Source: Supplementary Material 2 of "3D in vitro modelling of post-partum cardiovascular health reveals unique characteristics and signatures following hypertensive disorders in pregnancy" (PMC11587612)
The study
The authors build human cardiac spheroids from iPSC-derived cardiomyocytes, coronary artery endothelial cells and cardiac fibroblasts (2:1:1), embed them in collagen type 1 gel, and treat them with 10% plasma taken from women five years after a normotensive pregnancy, gestational hypertension or preeclampsia.

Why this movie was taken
It is one of three example recordings, one per plasma group, used to measure contractile activity after 96 h in plasma. Which plasma this spheroid received is unsure: the file has no descriptive caption and the frames no label. It shows one spheroid in a single greyscale panel that looks like transmitted light, with no fluorescent marker, on a Nikon Ti2 widefield microscope. The paper says each spheroid was recorded for 30 s; the frame interval and playback speed are not given. There is no clock or scale bar in the frames.

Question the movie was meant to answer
Does the spheroid contract, how often, and by how much does its diameter change between the relaxed and contracted states?

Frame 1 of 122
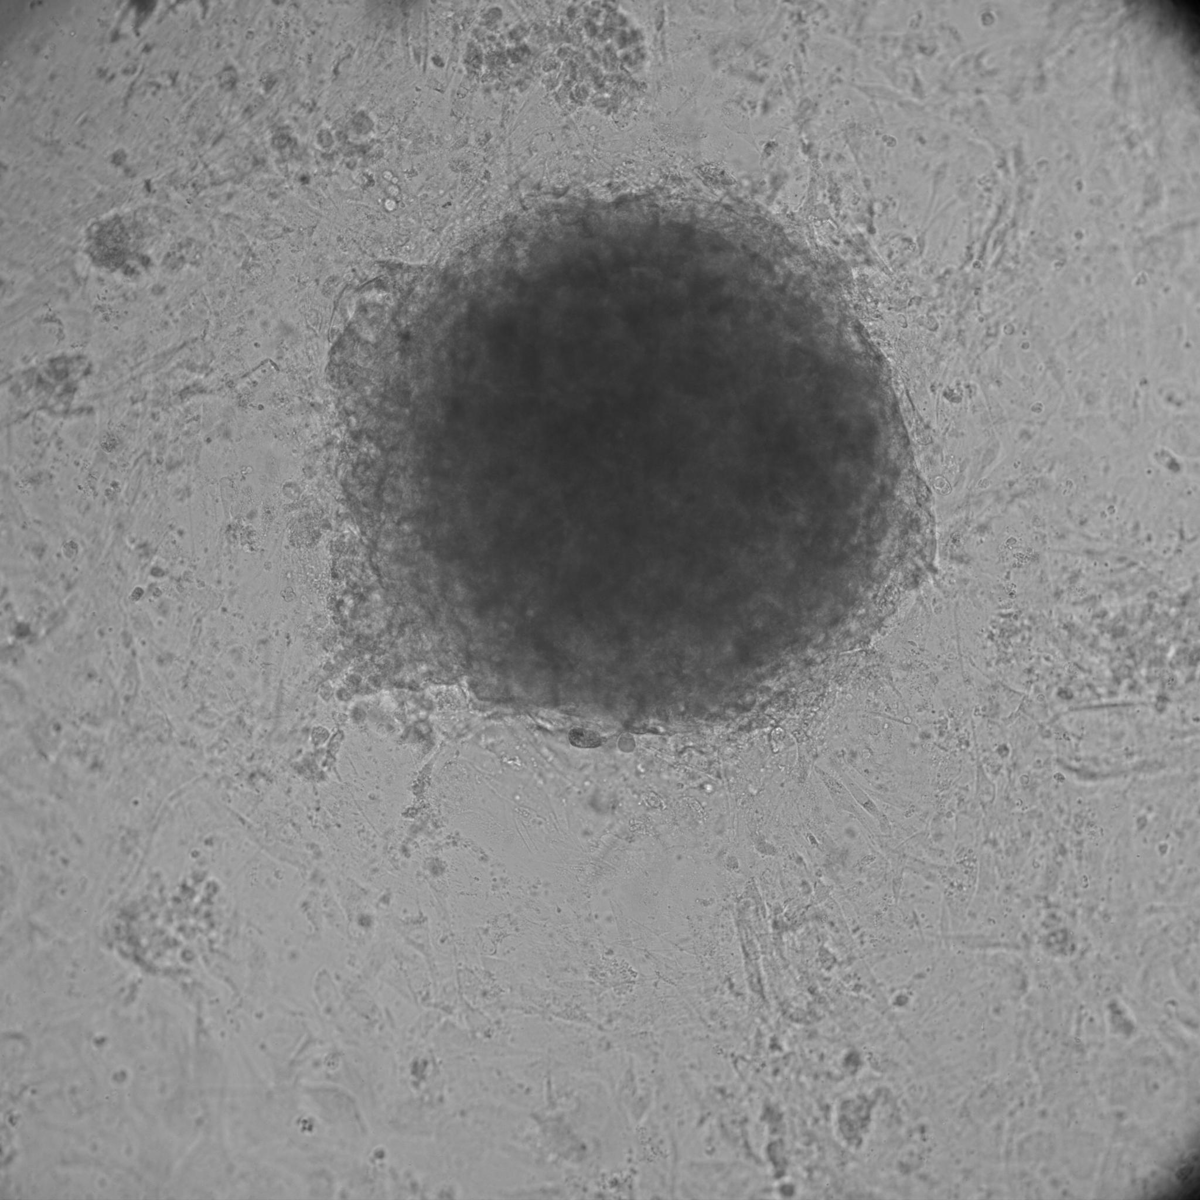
This is a miniature human heart tissue: iPSC-derived cardiomyocytes make up half the seeded cells, with coronary endothelial cells and cardiac fibroblasts sharing the rest, all held in collagen. After 96 h in patient plasma they have remained a compact, nearly round mass, dense enough to block most transmitted light. A looser, more translucent rim of cells surrounds this core, broadest on one flank, where individual rounded cells can be made out. Elongated, fibroblast-like profiles and small clusters lie in the surroundings, so some cells have probably migrated or been shed from the spheroid; without markers their identity is a guess.

In such tissue, cardiomyocytes typically fire spontaneously, gap junctions spread the action potential, and calcium entry triggers sarcoplasmic reticulum release, letting myosin pull on actin. If coupling is good, the whole spheroid shortens together, then recoils as calcium is pumped away. Fibroblasts, matrix and the attached gel set the stiffness it works against. Plasma factors could alter rate, force or coupling, which the recording reads as beat frequency and diameter change.

A single frame cannot say whether the tissue is relaxed or mid-beat. The intact core is compatible with living muscle but does not prove it; this outline is the reference for later movement.

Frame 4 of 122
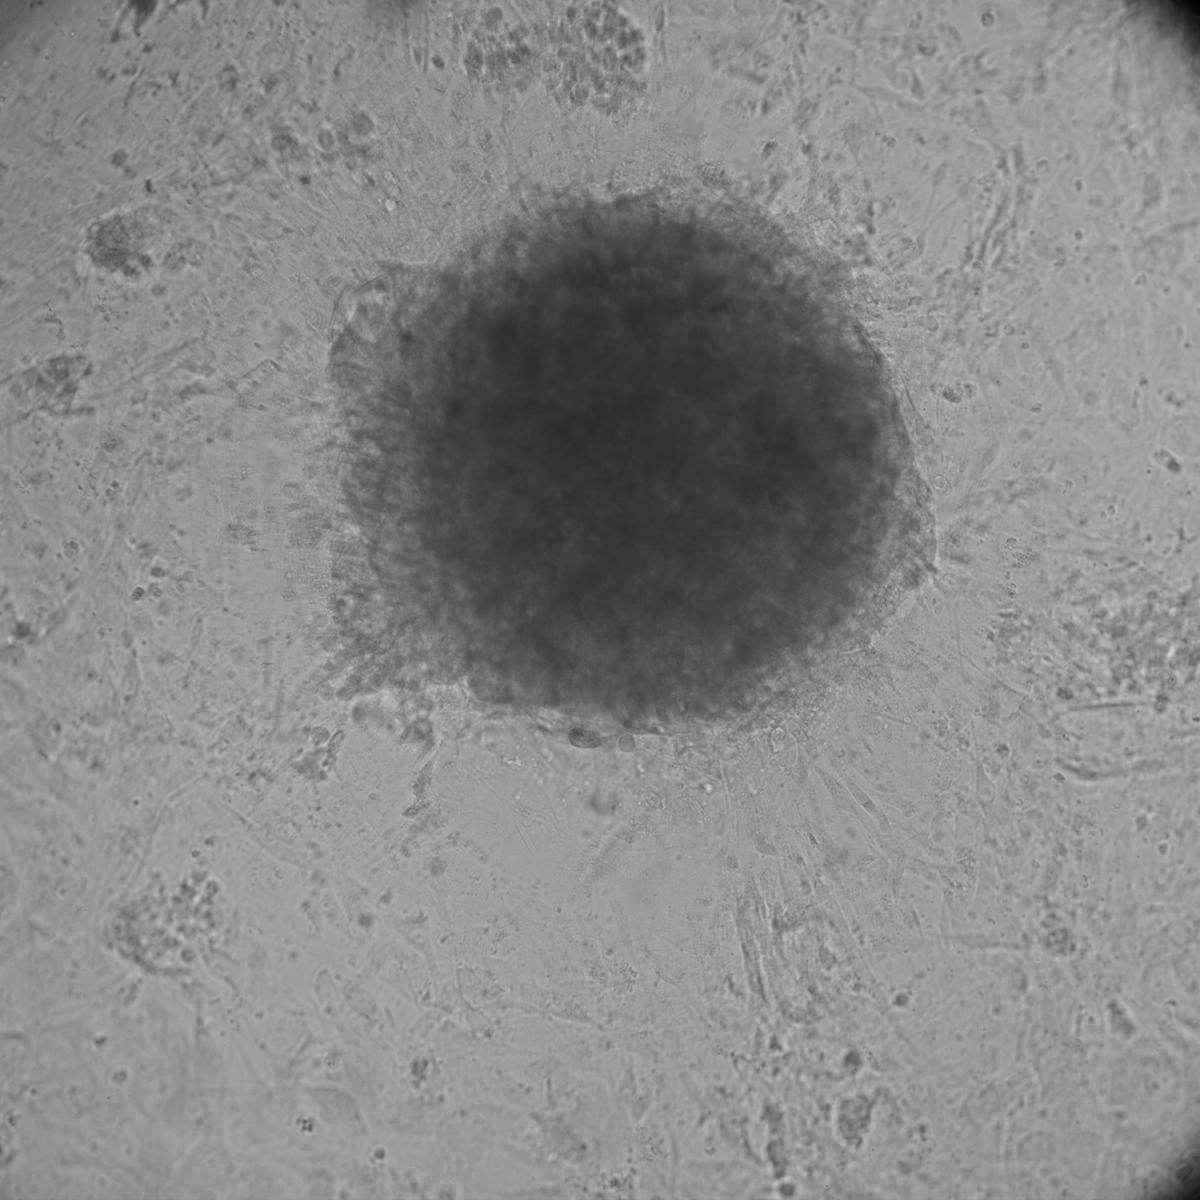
The cardiomyocytes have probably just begun a beat. The spheroid holds still through frame 3, then in frame 4 the cells of its rim smear into short radial streaks, most clearly on the broad, loose flank. Motion blur within a single exposure suggests a fast pull toward or away from the centre. Because it follows a quiet spell, the onset of shortening is the likelier reading. The outline has barely changed, so this is not yet a measure of contracted diameter.

Streaking around much of the circumference suggests that many cardiomyocytes are activated nearly together, as expected if gap junctions carry the action potential through the tissue. The surrounding cells and matrix streak too, including the rounded cluster just beyond the spheroid, while more distant cells stay sharp. A focus change or stage jolt would not spare them, so the muscle is probably tugging on attached collagen and cells. The first frame can now be taken, provisionally, as the relaxed state.

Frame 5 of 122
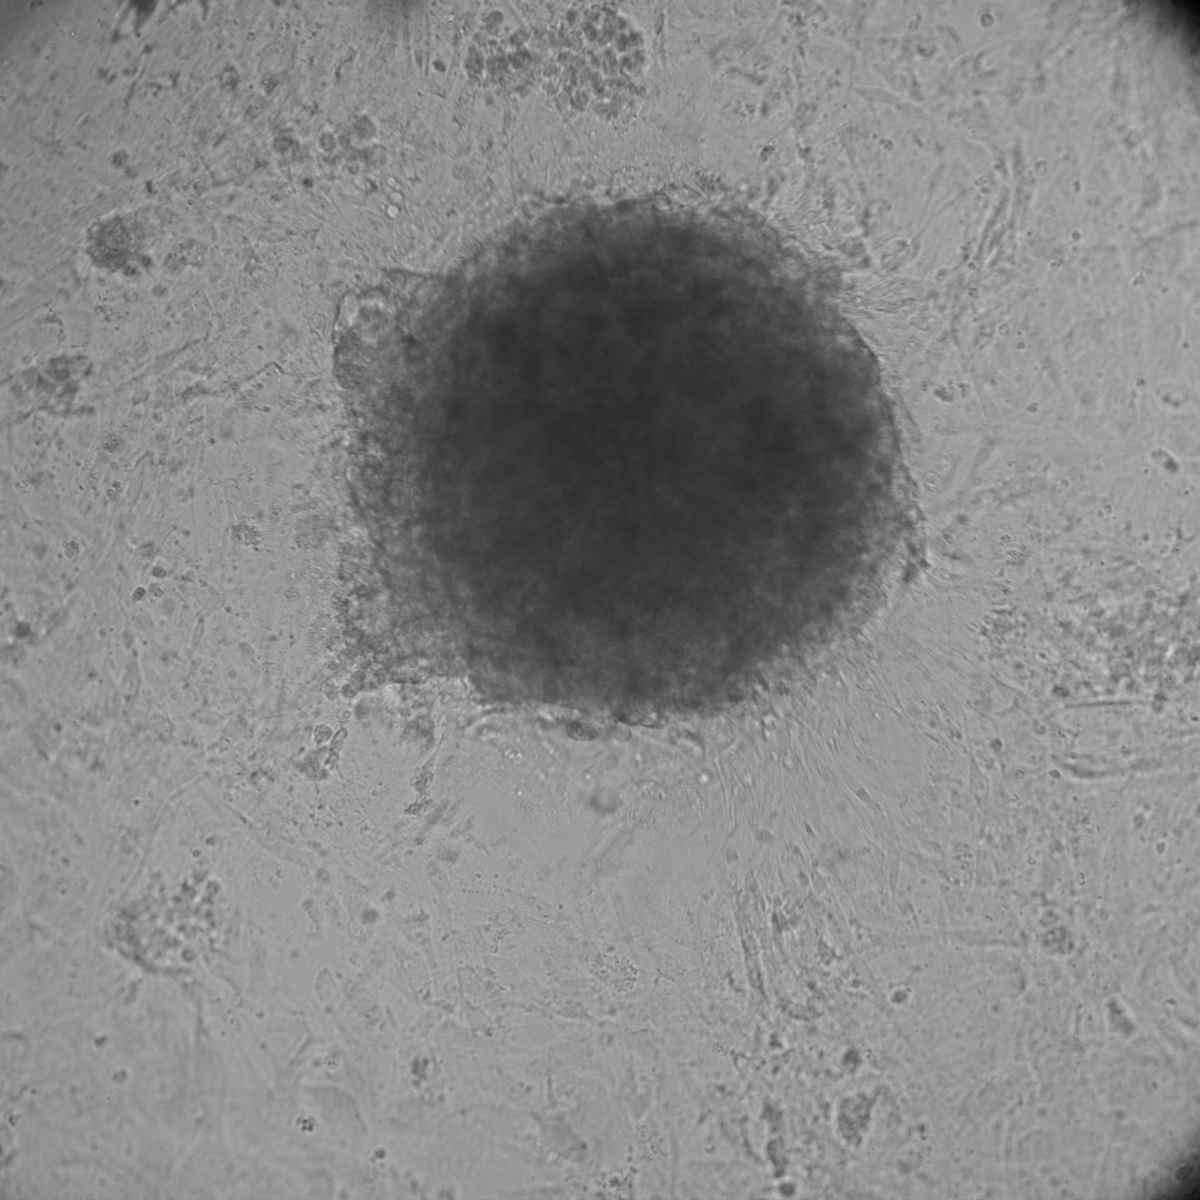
The cardiomyocytes have now shortened and the spheroid is in systole: its edges have moved inward from opposite sides since frame 4, so the mass narrows by only a few percent instead of sliding as a whole. The cells along the lower border and the flank opposite the loose rim show this best. It confirms that the frame 4 streaks were the onset of shortening.

Rim cells on the broad flank are sharper again, so that side has slowed, probably near peak shortening, where myosin force is balanced by the stiffness of tissue and gel. Fine streaks remain along the lower border away from that flank, which could mean it is still moving or that the matrix there is stretched taut.

Cells just outside the spheroid, including the nearby rounded cluster, shift slightly toward it while distant ones stay put. The muscle is therefore loading its surroundings, probably through collagen and attached cells. Whether this is the minimum diameter depends on the next frames.

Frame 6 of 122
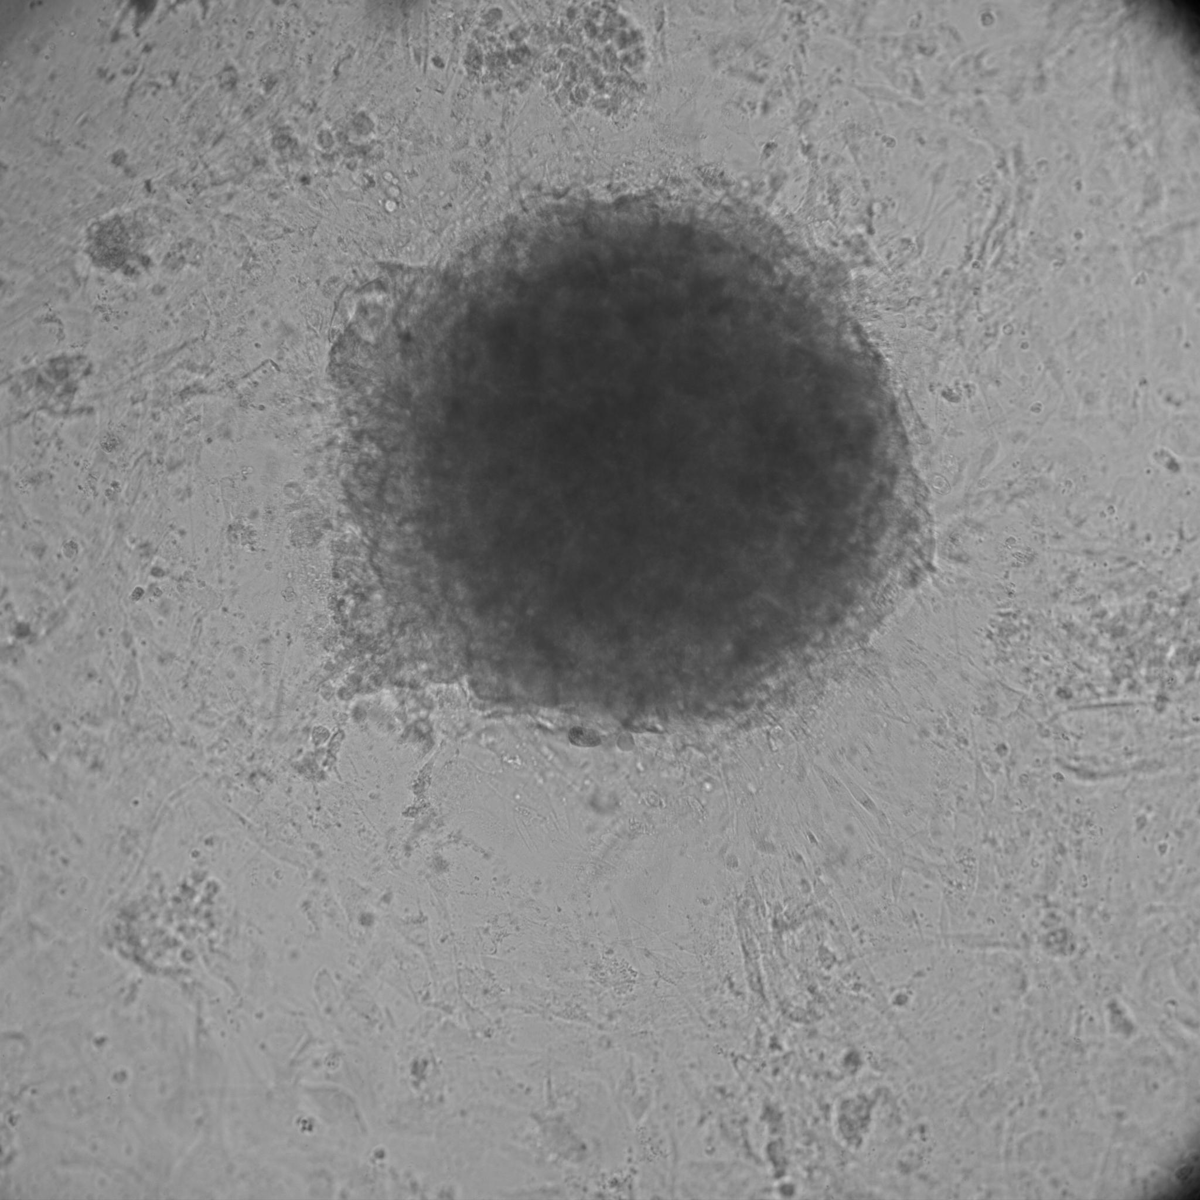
The cardiomyocytes are now relaxing and the spheroid is re-lengthening: its opposite flanks and lower border have all moved outward since frame 5, widening the mass by roughly 2%. Because the borders move apart, this is true recoil and not drift. Frame 5 is therefore the most contracted state sampled so far, though the real peak may have fallen between frames.

Most of the re-expansion fits within one frame interval. Underneath, calcium is probably being pumped back into the sarcoplasmic reticulum by SERCA and expelled by sodium–calcium exchange, so cross-bridges detach and the strained tissue and collagen spring back. Cells just outside the spheroid, including those below its lower border, move outward with it while distant ones stay put, which supports elastic coupling to the gel.

Relaxation is still unfinished: about a fifth of the shortening remains on every side. Streaks are plainest on the flank away from the loose rim, but that flank was pulled in farthest and has recovered the same share as the rest, so they mark a longer journey and not slower relaxation. The next frames should show whether the resting diameter is regained.

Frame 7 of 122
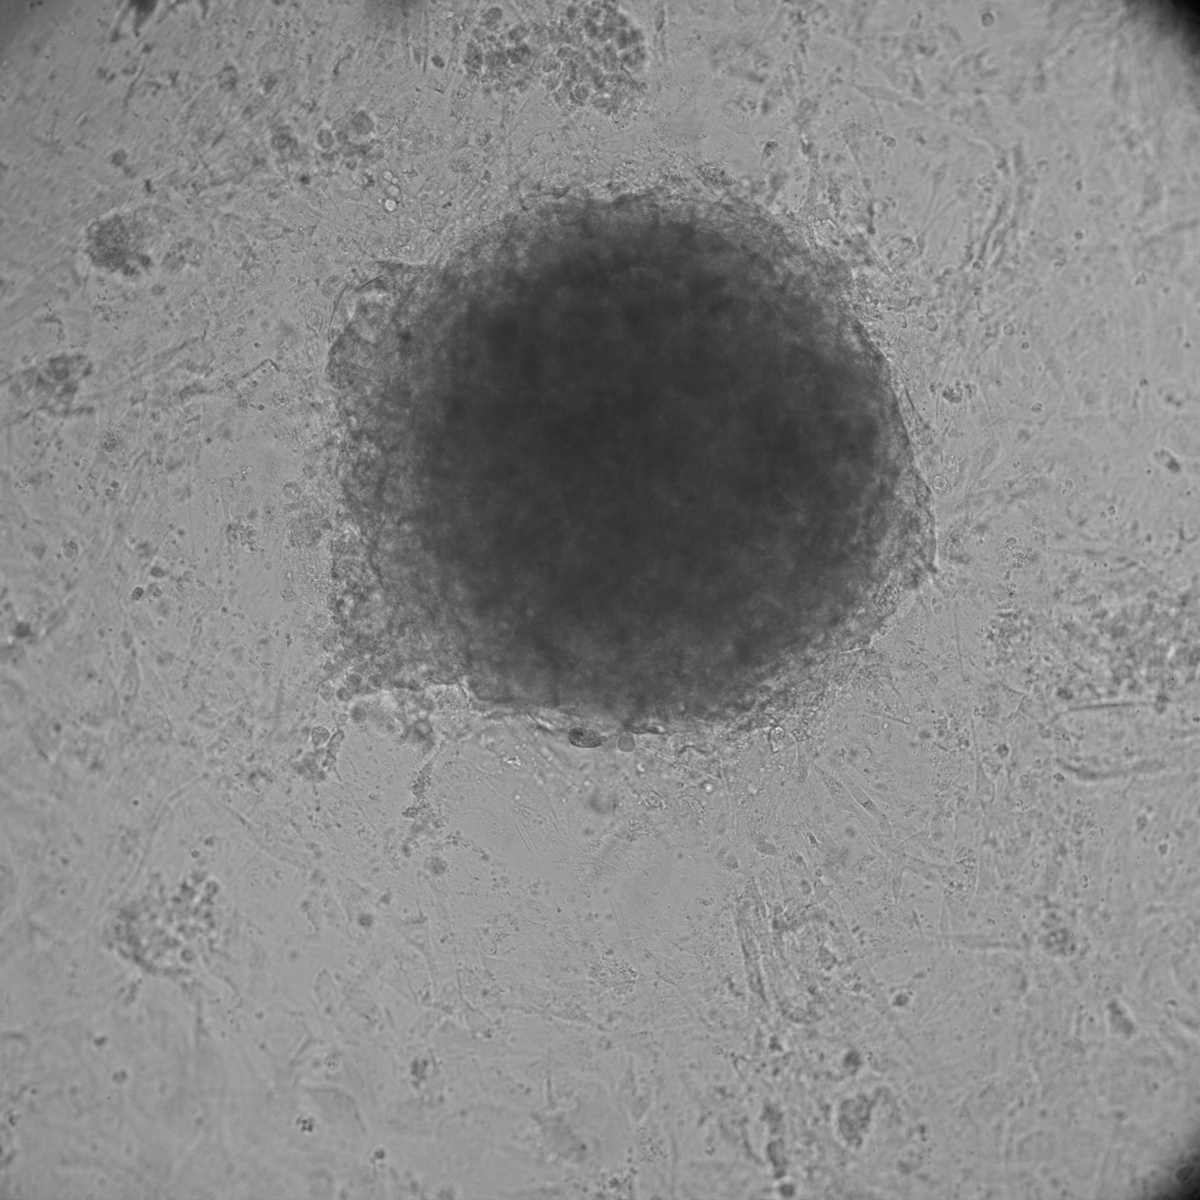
The cardiomyocytes have nearly finished relaxing, and the spheroid is entering diastole. Its borders have moved outward by only about another 0.4% of the diameter since frame 6, and individual rim cells and nearby matrix are now sharp all round. The streaks that lingered on the flank away from the loose rim are gone. They were therefore most likely blur from the last of the recoil, which weakens the frame 5 suggestion of taut collagen.

That flank covers slightly more ground over this interval, but both flanks have now regained about 94% of their shortening. They relax in step, so cross-bridge release is probably synchronous through the tissue and one side simply has farther to return. Cytosolic calcium is presumably back near its resting level, with few cross-bridges still attached.

Visible motion thus spans about frames 4–6. If the 122 frames evenly cover the stated 30 s, that is roughly 0.5–0.75 s, plausible for a spontaneous beat. Beat rate needs the next contraction.

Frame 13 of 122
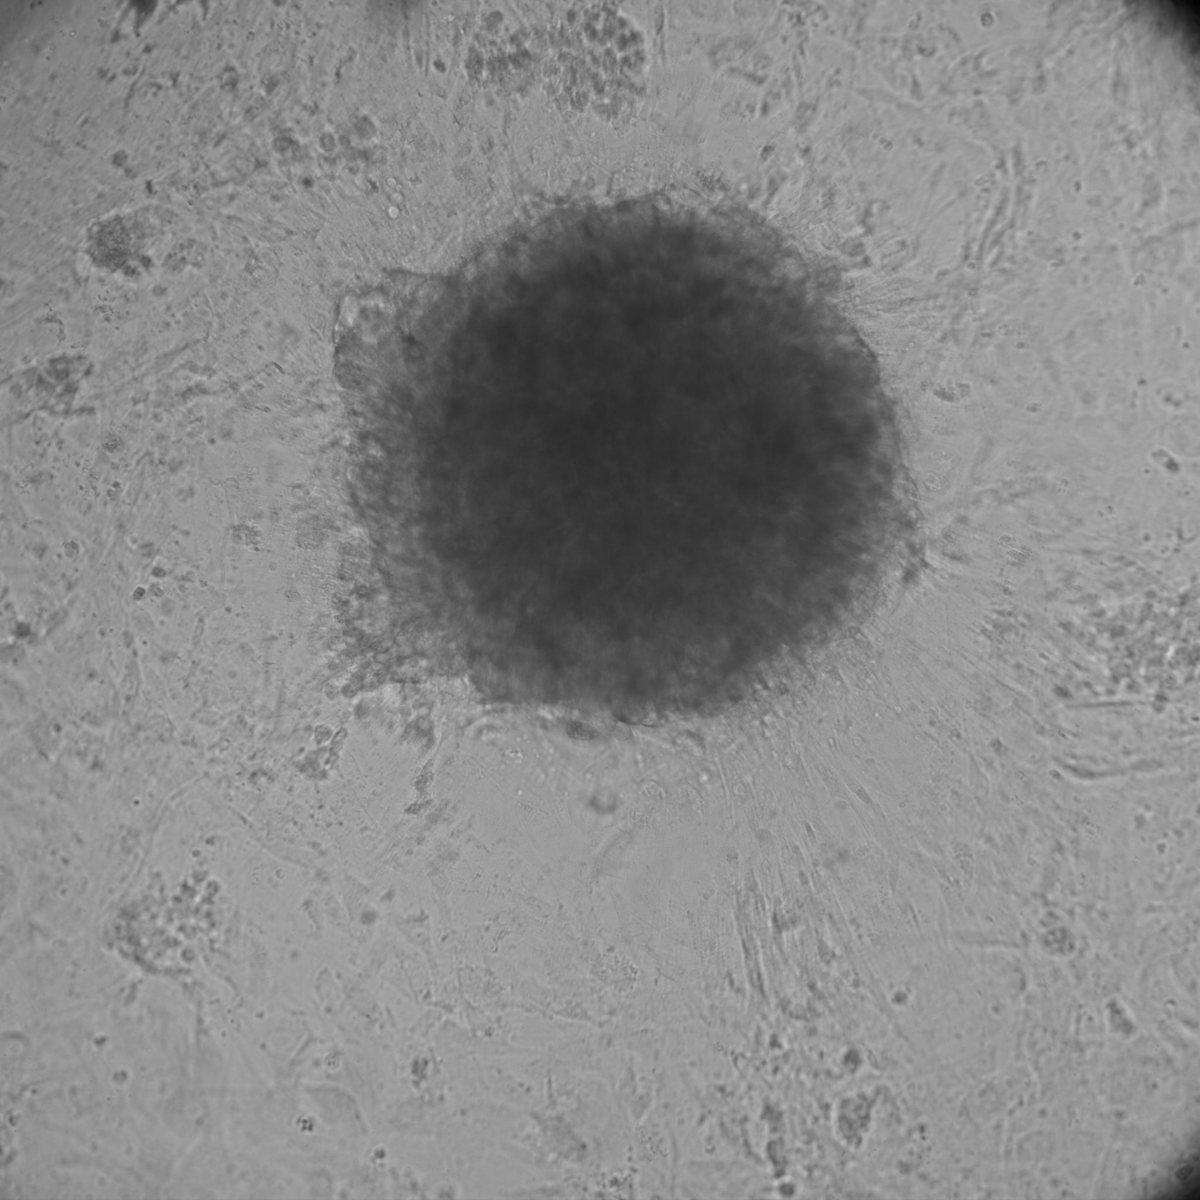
The cardiomyocytes have fired a second beat after a real diastolic pause. From frame 7 through frame 12 the spheroid's borders and rim cells look still; they only creep outward by about 0.2% of the diameter, the last small tail of relaxation. Then, within one frame interval, both flanks and the lower border move inward. The rim is heavily blurred because the exposure takes in most of the shortening: averaged over it the mass narrows by about 2%, while the blur trails run in to roughly 4%, a better guide to the peak.

The quiet interval probably reflects slow pacemaker depolarisation toward threshold, with calcium stores refilling, though neither is visible here. Streaking around most of the circumference again favours well-coupled activation.

Radial streaks now reach well into the surroundings, and nearby cells shift toward the spheroid while the most distant stay sharp, so each beat probably strains a wide zone of gel.

The beats are about 8–9 frames apart. If 122 frames span 30 s, that is about 2–2.2 s, or 27–30 beats per minute; one interval cannot establish regularity.

